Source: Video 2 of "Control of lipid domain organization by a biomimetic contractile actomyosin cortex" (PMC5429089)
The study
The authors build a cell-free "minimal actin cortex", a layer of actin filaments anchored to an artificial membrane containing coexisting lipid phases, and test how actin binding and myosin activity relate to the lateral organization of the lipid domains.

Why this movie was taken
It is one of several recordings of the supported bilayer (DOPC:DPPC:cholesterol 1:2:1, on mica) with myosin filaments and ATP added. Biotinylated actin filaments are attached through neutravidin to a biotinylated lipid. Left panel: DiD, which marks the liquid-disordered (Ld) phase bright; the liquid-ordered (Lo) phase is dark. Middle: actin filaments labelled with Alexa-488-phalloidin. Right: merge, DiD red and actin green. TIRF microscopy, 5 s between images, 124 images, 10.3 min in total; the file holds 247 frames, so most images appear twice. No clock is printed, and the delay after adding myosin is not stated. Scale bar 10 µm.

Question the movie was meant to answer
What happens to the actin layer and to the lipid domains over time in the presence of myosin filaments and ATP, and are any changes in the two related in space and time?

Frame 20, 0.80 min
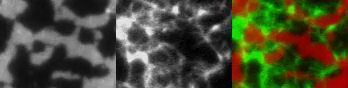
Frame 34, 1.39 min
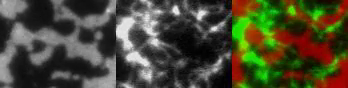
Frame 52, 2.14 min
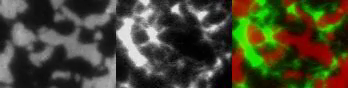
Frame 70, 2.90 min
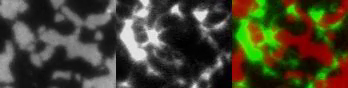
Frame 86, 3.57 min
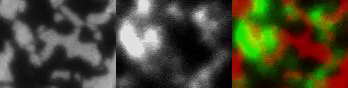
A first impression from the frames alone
Ld necks close in the direction line tension should oppose, so the closures may themselves report active force. The frames show several Ld necks thinning and closing next to bright actin between about 0.7 and 4 min, mostly while actin is condensing. My notes repeatedly allowed line tension as the alternative cause. Established physics of flat two-phase fluids weakens that alternative. An in-plane neck has concave edges, so line tension alone should draw fluid into the neck and widen it. A flat strip has no Rayleigh-Plateau pinching instability of the kind a cylinder has. I infer that each closure needs an outside push, such as anchored Lo being drawn together, or boundary fluctuations as large as the gap. Line tension would then act only after the Lo edges touch. This would turn single neck closures into a local force readout.

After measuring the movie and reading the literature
Some fluid membrane necks close under contracting actin
In one movie two wide bridges of the fluid membrane phase close while the attached actin layer condenses, against what a simple edge-tension simulation predicts, but the paper's own no-myosin images also show such bridges broken, so a closure does not by itself report motor force.

The test that would decide the claim, counting neck closures without myosin activity, cannot be run on the available movies. The nearest evidence speaks against a clean motor readout: in Fig 2C the same lipid mixture with actin and no myosin shows an Ld network broken into pieces after 32 min (one field, by eye).

What is seen: the fluid (Ld) phase starts as a connected network between ordered (Lo) areas carrying actin. As actin condenses, 2 of the 4 named necks close for good: beneath the node (1.6 um, 2.4 min) and beside the bar (1.9 um, 2.7 min). The finger only thins, and the tail junction pinches at most briefly. Two further gaps close and reopen, and a thin neck away from clusters survives. Ld pieces rise from 2 to 8 in 2.5 min while boundary length grows 11%.

Line tension alone: in simulations from the first images Ld did not fragment, and both necks that closed for good widened in all three limits tried. The rule is not absolute. In the viscous run 2 of 5 narrowing sites, the finger and the right-hand gap, narrowed as well. Edge jitter of 0.05-0.10 um cannot close necks of 1.6-1.9 um. An outside push on those two necks is thus the best inference, from a simplified model without anchoring.

Video 1, one independent field, also fragments: 19 lasting Ld splits, 11 of them in 2.3-6.3 min (p 0.007, window chosen afterwards). Much is less clean. Its boundary length does not rise. The timing depends on threshold, and at 0.4 most splitting comes later. A simple neck count found late closures as common as early ones, and a width-matched one found no Ld excess. Five late splits coincide with an apparent refocus. Splits favour places of changing actin (p 0.015), which does not survive correction for four tests, and are not reliably at brighter actin.

The paper already reports and plots Ld splitting and attributes it to forces on phase boundaries. Motor-free restructuring of such domains by bound actin is also known (PMC3957580). What remains is the neck-width comparison, on two necks in one movie. Closures may report force from the actin layer; whether motor or adhesive is untested. I score it low.

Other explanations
A. Passive actin adhesion or crowding without motors, about 25% as main cause. For: Fig 2C, actin without myosin, Ld network broken after 32 min, judged by eye in one field; Fig 2D-E contour length rises at 3 of 3 temperatures. Against: slower, and in Video 1 actin is bound before the splits, with 1 of 19 in the first 2 min.
B. Line tension alone, about 5% for the wide necks. Against: 2 of 2 wide closures oppose it in simulation. For: in the viscous run 2 of the 5 narrowing sites also narrow, the finger (1.83 to 1.56 um) and the right gap (1.01 to 0.84, then 0.03 um); by eye the right gap also closes in the friction run, although 5 of 5 widen there down to 0.92 of boundary length. My component count did not register the right gap closing. Thus the rule that line tension always opens a neck is false as a general rule. Simulation assumes equal viscosities, mirrored borders and no anchoring.
C. Edge fluctuations, under 5% for the wide necks: SD 0.05-0.10 um against 1.6-1.9 um. Possible for gaps below about 0.5 um, including several late splits in Video 1.
D. Optics or threshold: excluded for the two wide closures, which persist to the end; not excluded for the late Video 1 splits.

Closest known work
Nearest, opened: PMC5429089 (source) reports the same splitting with the same active-force explanation, and holds the passive counter-case (Fig 2C). Left as new: only the neck-width against line-tension-simulation comparison, on two necks.
PMC3957580 (opened, passages): motor-free bound actin prevents macroscopic Lo/Ld domains on a mica-supported DOPC/DPPC/cholesterol bilayer; no contraction, no neck events.
PMC10214452 (abstract only): DNA-origami line-actants control domain coalescence and fission; no contracting layer.
PMC12499385 (abstract only): branched actin stabilises lipid microdomains on vesicles.
Koster 2016, cited in the source for Lo domain disappearance: not found by search, not opened.
From memory only, a lead: Hele-Shaw theory reporting pinching by surface tension alone for some dumbbell shapes; not found in open papers.

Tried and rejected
Two automatic neck counts in Video 1. The first gave Ld closures 1 of 10 before condensation, 3 of 12 at 3.0-5.5 min, and as many late (6 of 15 at 8.3-10.8, 5 of 14 at 10.8-13.3), against the reading that closure tracks condensation; late ones include sub-resolution widths and the refocus. The second gave 2 of 31 Ld and 2 of 41 Lo, and missed visible splits, so its null is weak. Persistent-core splitting was then used, so that choice is post hoc. Video 1 contour length is focus-limited. Neck J discarded because its cut jumped between positions. Fig 2C judged by eye. Not run: actin flow against thinning rate. Not available: blebbistatin, no-ATP or actin-free movies.

